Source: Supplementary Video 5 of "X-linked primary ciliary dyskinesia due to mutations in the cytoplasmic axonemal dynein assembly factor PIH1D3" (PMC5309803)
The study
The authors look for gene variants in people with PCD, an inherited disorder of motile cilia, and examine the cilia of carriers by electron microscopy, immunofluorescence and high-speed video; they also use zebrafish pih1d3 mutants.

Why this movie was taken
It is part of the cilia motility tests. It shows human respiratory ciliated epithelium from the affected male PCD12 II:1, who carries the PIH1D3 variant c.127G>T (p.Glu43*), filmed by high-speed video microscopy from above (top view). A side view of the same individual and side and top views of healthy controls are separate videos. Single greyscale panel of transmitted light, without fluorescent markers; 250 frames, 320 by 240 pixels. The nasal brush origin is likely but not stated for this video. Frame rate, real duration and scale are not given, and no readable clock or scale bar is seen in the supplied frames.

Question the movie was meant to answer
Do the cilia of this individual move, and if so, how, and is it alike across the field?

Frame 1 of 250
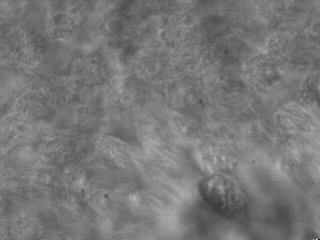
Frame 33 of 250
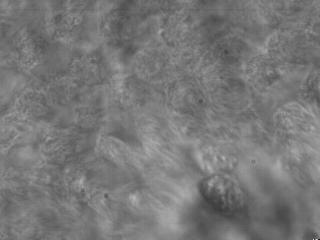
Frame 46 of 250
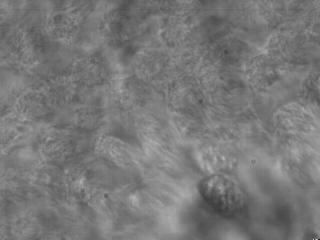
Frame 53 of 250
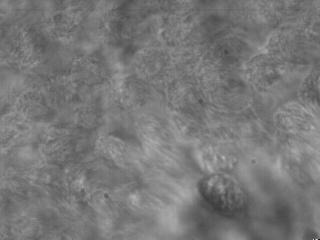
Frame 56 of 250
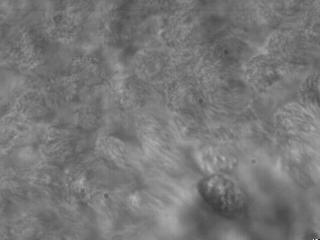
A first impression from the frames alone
The swings are shallow but not slow: the weak tufts cycle as fast as, or faster than, the healthy control. The moving tufts cycle about every 28, 38 and 44 frames, while the healthy top view was measured at about 50 frames per cycle. If both were filmed and exported at the same frame rate, beat frequency is preserved or raised while amplitude is strongly reduced. From established work, losing outer arms mainly lowers beat frequency, and losing inner arms mainly affects bend shape and amplitude. Fast, small swings are therefore not the simplest outcome of losing outer arms. Inference: outer arms may be partly kept in these cells, or a small-amplitude oscillation may run fast because it meets little load. Frame rate is not given, so the comparison could fail.

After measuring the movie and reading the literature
Weakly moving patient cilia keep a normal rhythm
In one patient with a cilia disease, the cilia that still move make swings two to four times smaller than healthy ones but repeat about as often, which the source paper already reports as "normal frequency" and links to partly kept outer motor arms.

Two things could not be tested. No cell was both filmed and stained, so the cause is taken from other samples of the same man. No frame rate is stated in the Methods read, so frequencies in hertz are inferred.

The question is whether cilia that move weakly in this PIH1D3 patient also move slowly. They do not. All three named tufts keep a steady rhythm, at 28.2, 39.2 and 44.4 frames per cycle. The field median is 46.5 frames, between the healthy top view at 54.1 and the healthy side view at 39.2. Frequency is therefore normal; "faster than healthy" holds against one of two controls. The swing is smaller: 0.90 against 3.67 pixels in top views, 0.57 against 1.39 in side views, if magnification is equal. The method recovered injected swings at 91-94%.

One result went against the amplitude measure. Patient PCD392, reported static, reads 0.84 pixels because of a 21.7-frame vibration of the whole field. In the slow band that carries the beat it falls to 0.36 pixels, while the main movie stays at 0.89, and none of its 156 strongest blocks lies at 35-60 frames.

Unequal frame rates are unlikely. Five dust marks sit on identical pixels in this movie, its side view and both controls, so one camera was used. These movies also share a line near 0.200 cycles per frame, weak in the main movie. If that is 100 Hz mains, the patient beats at about 10.8 Hz.

Partly kept outer arms are well supported, by the paper. It says the moving cilia of this patient beat "with normal frequency but a jittery dysmotile and disorganized pattern", citing this video. Its table gives 12.6 Hz in 2009, and outer arms in 45% but inner arms in 2% in 2015. Figures 2, 3 and 6 show residual outer arms. One entry does not fit: in 1989 outer arms were kept in 82%, yet the cilia were recorded as static. The low-load rival is not supported in this movie; in side views patient and control show the same trend.

CCDC103 patients with partial arm loss also often beat at normal frequency, and CCDC65 cilia are stiff, small in stroke and faster.

What remains is one fast patch in one movie, and the control side view has fast patches too. The finding is real, but the source paper already reports and explains it.

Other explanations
1. Low load lets a weak beat run fast: about 10%, possible contributor. Test: frequency against amplitude. Main: none (r = 0.07; Spearman 0.11, p = 0.16). Against my reading: strongest blocks of PCD12 side do show smaller swings at higher frequency (Spearman -0.32), but so does control side (-0.32), so this is not patient-specific; over all blocks the sign reverses (+0.15).
2. Different capture or export rates: about 5%. Against: shared dust and shared 0.200 line. Remaining doubt: the line is weak in main and no rate is stated.
3. Vibration taken for beating: under 5% for the three tufts, which are local and outside the shared lines. For the 22.0-frame patch it is a live rival, since PCD392 vibrates at 21.7 frames.
4. Temperature, donor or focal-plane differences: about 5-10% for the ranking against controls. The two controls differ by about 35%, more than either differs from the patient. Equal magnification is assumed, not shown.

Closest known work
NEAREST: PMC5309803 (source, opened): same patient and movie, same normal frequency, same partial ODA retention. What is left as new is only a swing measurement and one isolated fast patch.
PMC4518667 (opened): CCDC103 His154Pro, another assembly factor, partial arm loss, frequency often normal (10.6 Hz, range 0-16.3).
PMC3753302 (opened): CCDC65, stiff, limited stroke, faster (14.52 against 10.89 Hz); an N-DRC defect.
PMC11274998 (opened): CCDC39/CCDC40, stiff, rapid, flickery, reduced amplitude, IDA loss.
PMC7444499 (opened): CFAP57; human cells slower (10.75 against 16.98 Hz), which runs against a simple rule that inner-arm defects spare frequency; Chlamydomonas frequency unchanged and bend smaller.
PMC12755853, PMC12984594 (opened by keyword) and PMC3555958 (abstract opened): no comparable measurement seen.

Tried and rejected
Peaks at 10.2, 6.3 and 5.0 frames: rigid shift, shared between movies, not beating. The 22.0-frame patch: set aside because PCD392 vibrates at 21.7. Low-load prediction: not seen in main, mixed in side views. Patient-specific fast patches: weakened by two fast patches in control side. Motile fraction: not reported, because blur and shake spread signal into still cells; 324 of 520 main blocks move under 0.5 px, against 57 of 520 in control top. Frame-rate metadata: not available, only PNG frames.

